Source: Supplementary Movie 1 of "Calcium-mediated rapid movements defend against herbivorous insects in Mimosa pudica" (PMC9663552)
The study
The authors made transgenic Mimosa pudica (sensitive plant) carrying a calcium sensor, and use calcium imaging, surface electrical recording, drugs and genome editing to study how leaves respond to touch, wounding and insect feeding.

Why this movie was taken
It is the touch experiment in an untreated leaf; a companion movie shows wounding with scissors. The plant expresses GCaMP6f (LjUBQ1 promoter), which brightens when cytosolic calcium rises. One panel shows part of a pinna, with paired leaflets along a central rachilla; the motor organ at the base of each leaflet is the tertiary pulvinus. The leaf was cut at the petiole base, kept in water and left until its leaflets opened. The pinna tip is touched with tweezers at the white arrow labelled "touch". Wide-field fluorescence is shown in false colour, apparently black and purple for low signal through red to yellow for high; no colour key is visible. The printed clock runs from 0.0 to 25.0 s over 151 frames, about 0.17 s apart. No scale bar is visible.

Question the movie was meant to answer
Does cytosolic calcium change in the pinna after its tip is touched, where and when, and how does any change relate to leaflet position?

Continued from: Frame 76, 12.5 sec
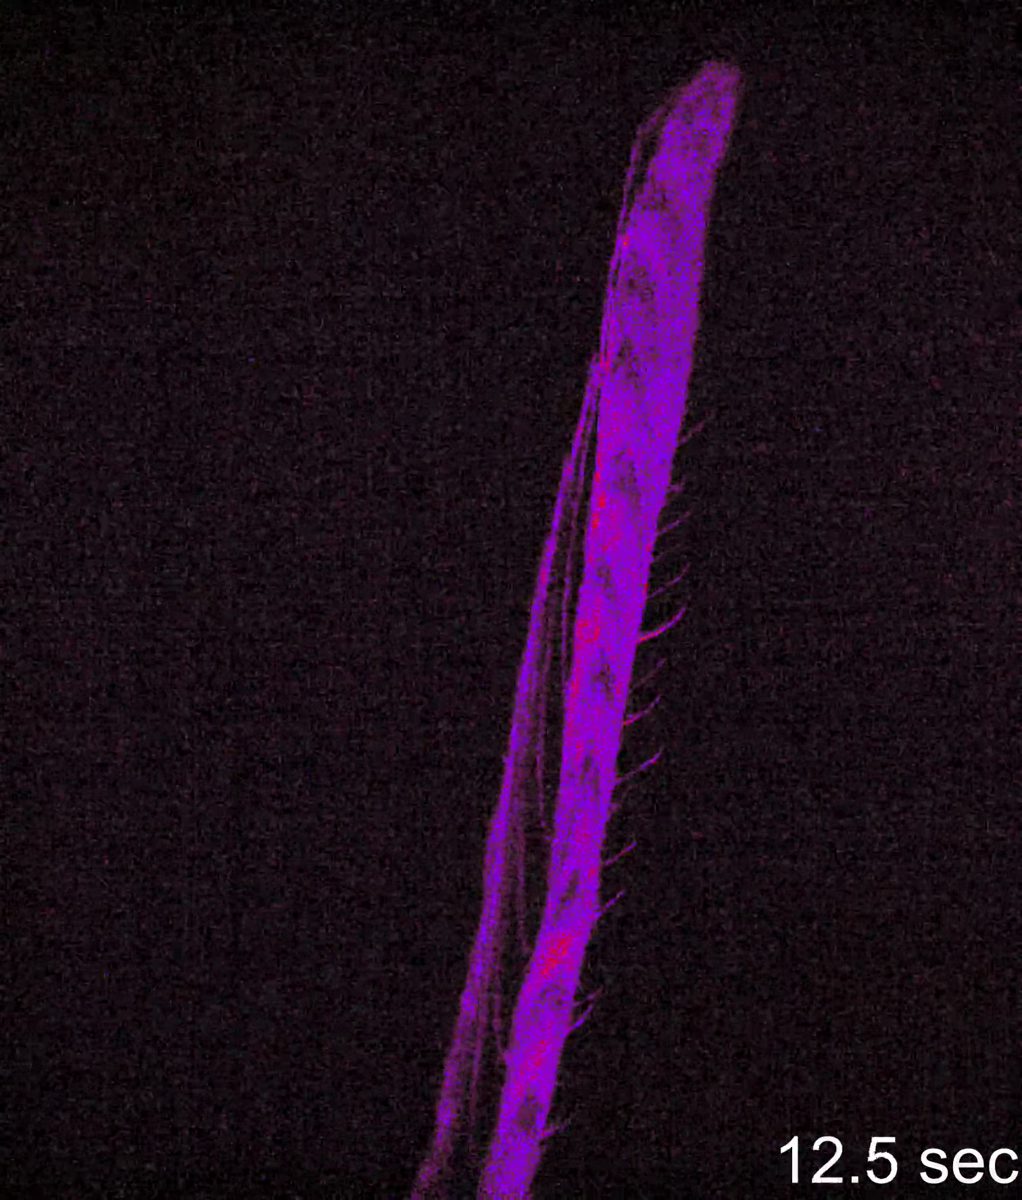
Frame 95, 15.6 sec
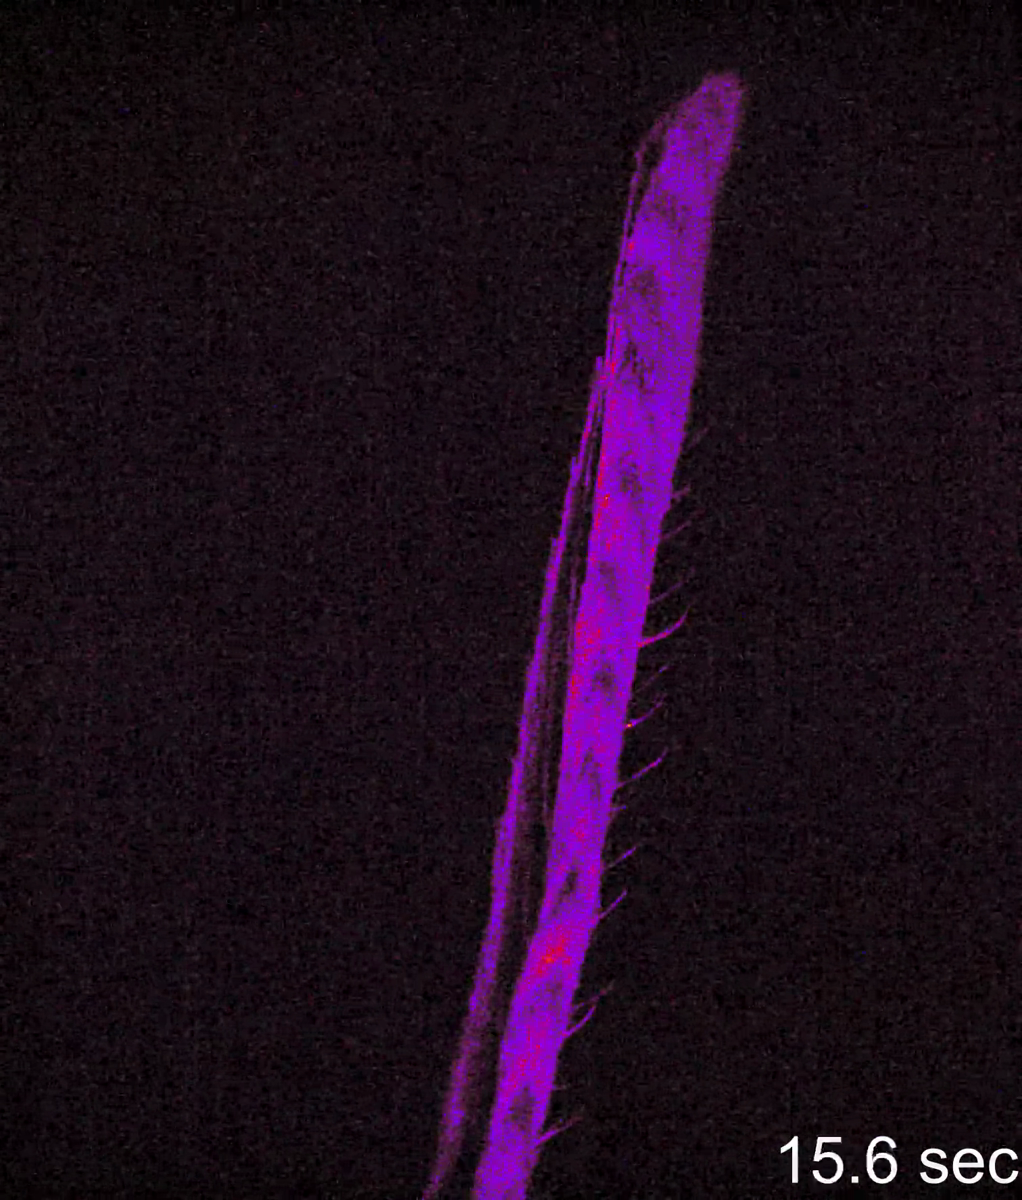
The pinna has settled into its folded state, and the motor cells are now at most finishing a slow tail of shrinkage. Over these three seconds the edge-on blades beside the main stack draw slightly closer to it, most clearly toward the base, and their separate margins merge. This creep is far slower than the earlier swing, which fits a little remaining water loss, although a slight turn or sag of the whole pinna could contribute.

No new GCaMP6f wave appears, and the weak patches along the stacked blades hold nearly the same place and strength. Such steadiness argues against a new travelling calcium signal and favours overlapping tissue or light from buried pulvini, though a sustained calcium rise cannot be excluded. No leaflet reopens, as expected: in other Mimosa work, motor cells need minutes to pump ions back and regain turgor. Folding therefore outlasts the visible calcium flare, while calcium in the hidden pulvini remains unknown.

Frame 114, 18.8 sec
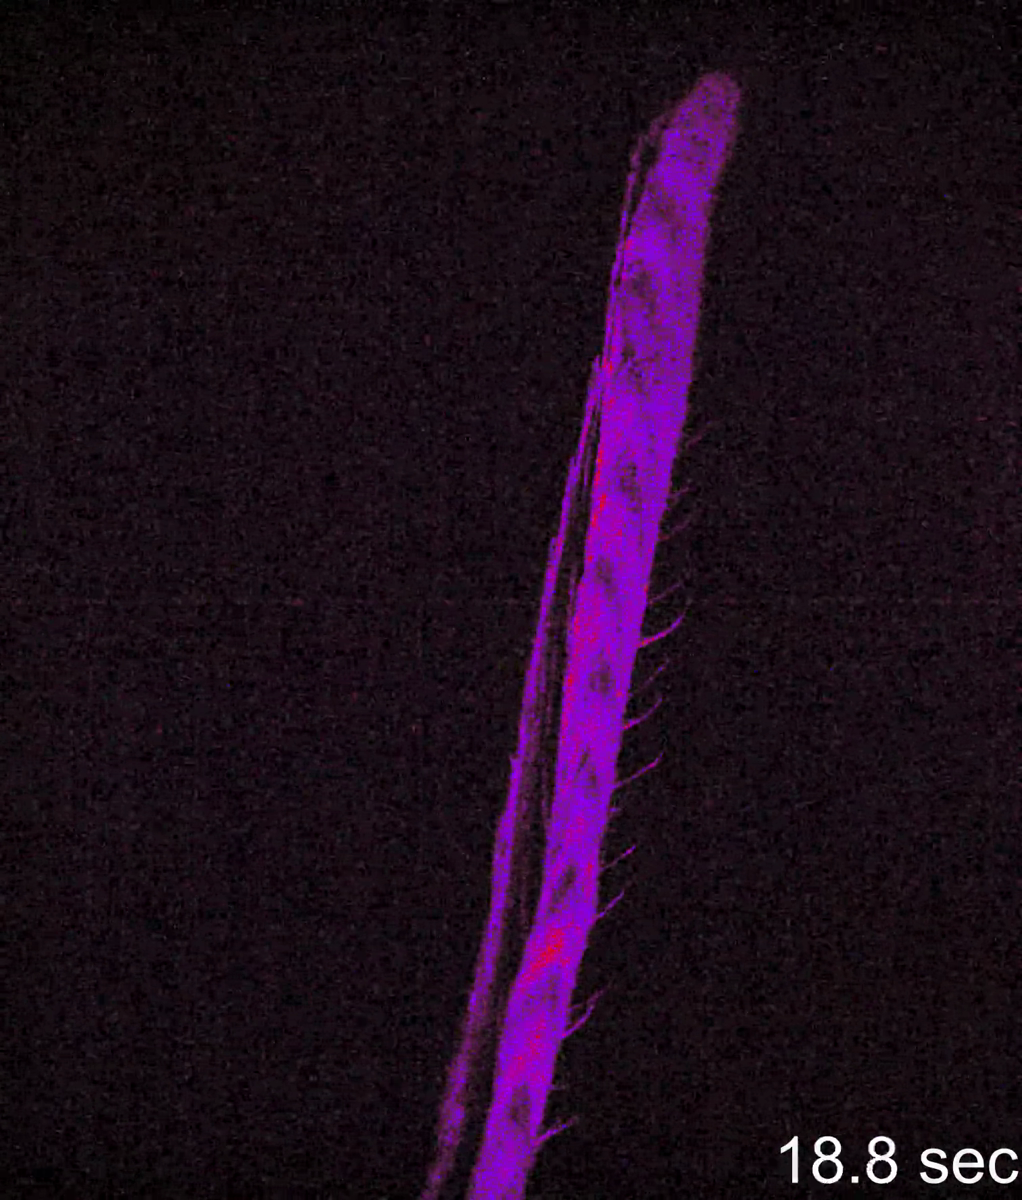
The folded pinna is now holding still, so the motor cells have probably finished nearly all their shrinkage. The edge-on blades keep almost the same distance from the main stack, and both shift sideways together by a very small amount. That shared shift is better explained by a slight lean of the whole pinna than by further bending at individual pulvini, so the slow tail of water loss suggested earlier has ended or become too small to see here.

GCaMP6f shows no second wave, either from the touched tip or returning from the base, and the weak patches along the stack only flicker in place. One touch has therefore produced one visible pass of the signal, without repeated firing. The leaflets stay shut with no new flare, which fits a fold maintained by lost turgor rather than by repeated calcium signals, although calcium inside the covered pulvini still cannot be read.

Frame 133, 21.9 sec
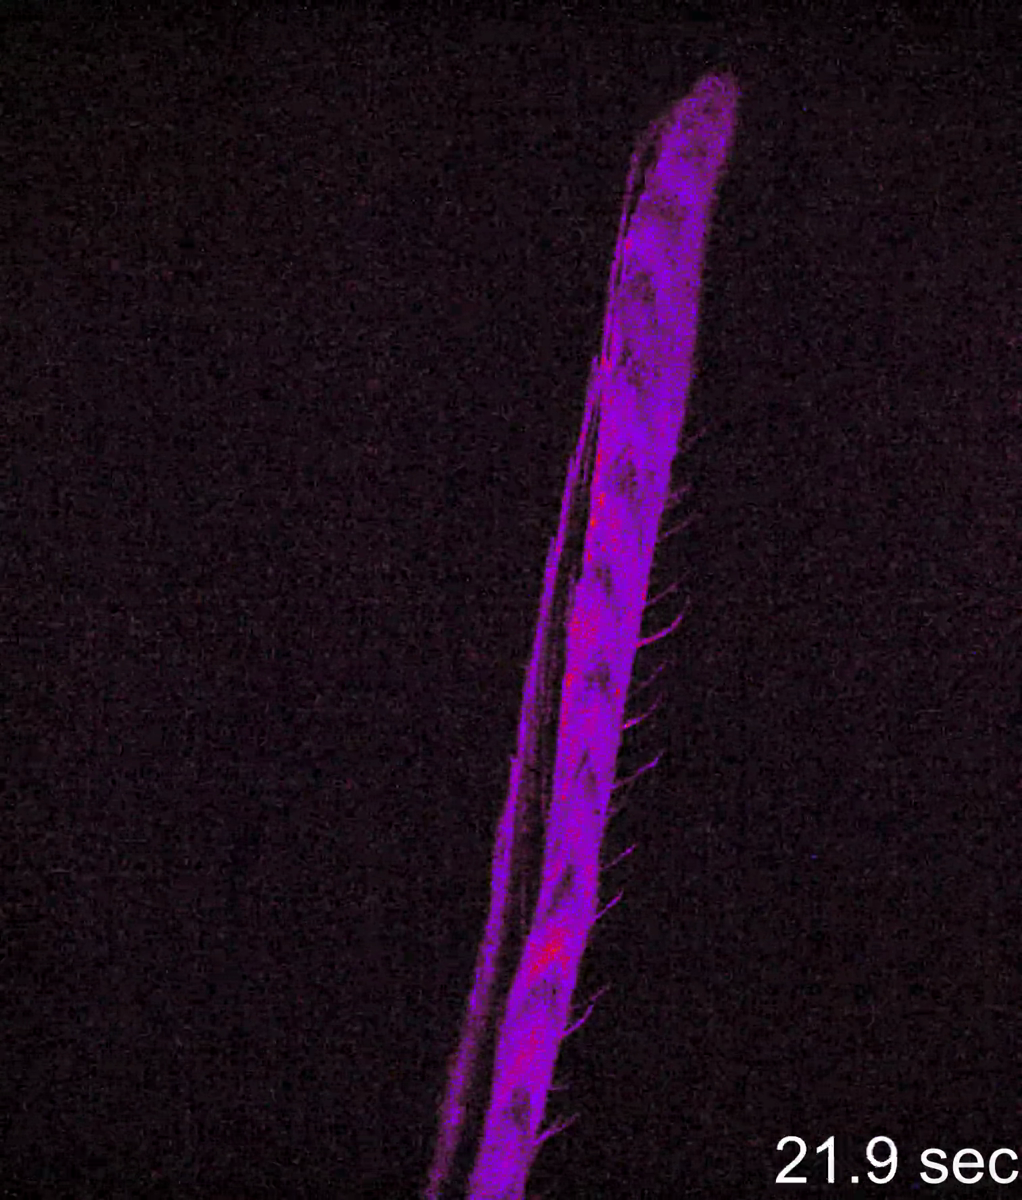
The pinna holds its fold: the edge-on blades keep the same distance from the main stack, and the only motion is the slight shared lean seen earlier, which continues more slowly and moves the whole pinna by little more than a hundredth of the stack's width. The motor cells therefore appear to be at a mechanical standstill, with water loss finished and any ion re-uptake still too small to push a leaflet open. The blades pressed against each other could also hide small changes in turgor.

GCaMP6f signal in the exposed tissue stays low, and its patches flicker in place without spreading. More than 13 s after the ninth pair fired, no further wave has appeared, which strengthens the reading that the touch produced a single pass. It cannot show whether the tissue is refractory, because no second touch was given, nor whether calcium in the covered pulvini has returned to rest.

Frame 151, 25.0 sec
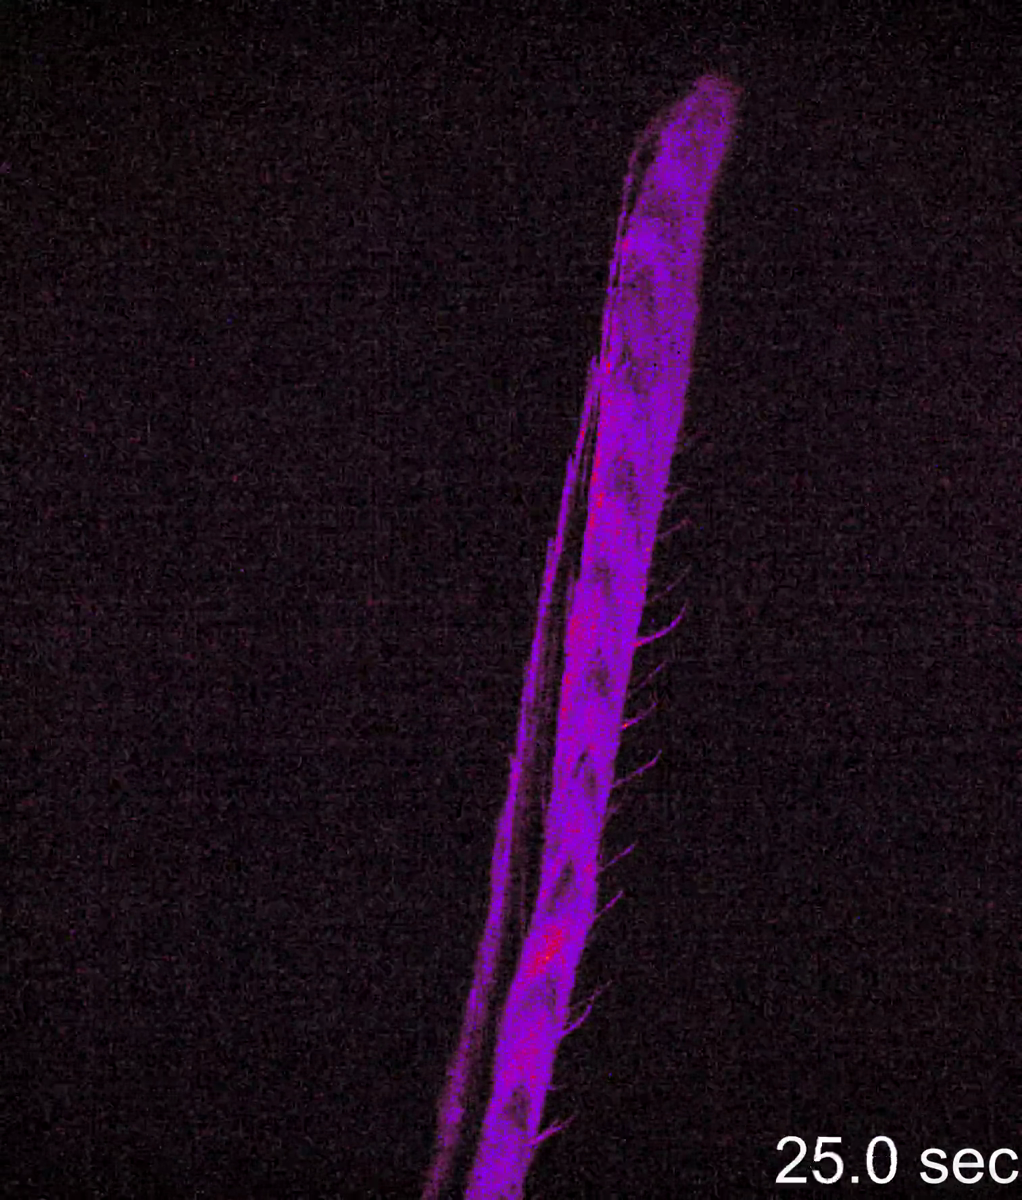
The pinna ends the movie still folded; it goes on leaning by about a hundredth of the stack's width, but the blades do not separate, so the motor cells have not visibly begun to regain turgor. GCaMP6f shows no new wave in the exposed tissue almost 17 s after the ninth pair began to fire. The weak patches along the stack keep their places and look at most marginally fainter, which is within their flicker and could also reflect slow bleaching.

The whole record therefore shows one tip-to-base pass of calcium rises, concentrated in the pulvini. Where the order could be resolved, in the second to fourth and the sixth to ninth pairs, calcium rose before the leaflets visibly moved. That supports calcium acting upstream of ion and water loss, but a causal test needs calcium to be blocked; in earlier work, tertiary pulvini given lanthanum or EDTA gradually lost the ability to fold (PMC7284940). Electrical recording would be needed to confirm the action potential, and calcium recovery stays unresolved because the folded leaflets cover the pulvini.

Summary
Each leaflet is held open by turgid motor cells in its tertiary pulvinus. From other Mimosa work, an electrical signal makes these cells lose ions and water, so the leaflet folds. The pinna rested with leaflets open until the tweezers reached its tip at about 4.8 s. GCaMP6f then reported a calcium rise in the terminal pulvini by 5.0 to 5.1 s, in the second pair at 6.0 and in the third at 6.3 s. The fourth to sixth pairs fired between about 6.7 and 7.4 s, the seventh at about 7.6, the eighth at 8.0 and the ninth at 8.3 s, each pair folding in turn. The tenth pair lifted at 8.8 s and an eleventh leaflet at 9.1 s, their pulvini out of view. An action potential along the rachilla probably carried the signal. The visible pulvinar spots were gone by 11.5 s, at least partly because folded leaflets hid them. The main swing ended at about 11.7 s; slow creep followed, and the pinna stayed shut to 25.0 s without a second wave.

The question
Yes: cytosolic calcium rises after the touch, strongly and mainly in the tertiary pulvini, in order from tip to base. The first step, from the terminal to the second pair, took about 1 s; later steps took roughly 0.3 s per pair. In the second to fourth and the sixth to ninth pairs, brightening was seen while leaflets still lay flat, and they lifted within about 0.2 s; in the fifth, both changes fell within one frame. The answer is clear for place and order: compare 0.0 s with 7.5 s, where flared pulvini sit above still-resting ones, and with 9.3 s. It is partial for mechanism, because timing supports calcium acting upstream of folding without proving it; earlier work in which lanthanum or EDTA stopped tertiary pulvini folding (PMC7284940) points the same way. Calcium recovery is unanswered, since folded leaflets cover the pulvini at 18.8 and 25.0 s.

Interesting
First, the signal waited about 1 s between the terminal and second pairs, three times longer than any later step, although these pairs lie closest together. In the companion wounding movie the terminal pair also fires at once, but the second follows only about 9 s later. Entry of the signal into the rachilla may be the bottleneck. The delays are clear but come from one leaf each; recording voltage at the tip and along the rachilla would test it.

Second, the rachilla brightened only faintly and briefly beside the front, far less than the pulvini, and the touched blade showed no clear wave, though motion blurred it at contact. Tissue beside the rachilla did not brighten with it, and each segment dimmed again even as the next pair flared, so simple glare fits poorly. The rise is near the noise, so confidence is low. The travelling signal may carry little calcium, or its calcium may be confined to deep vascular cells. Simultaneous electrical recording, with sensor expression targeted to phloem, would test this.

Third, the spots stayed visible longer toward the base, from about 1.6 s in the second pair to 3.2 s in the ninth. Basal motor cells may keep calcium high for longer, or their leaflets may cover them later. The trend is steady across the pairs; calcium recovery as its cause is a guess. Imaging pulvini with the blades trimmed, after recovery from cutting, would distinguish these.

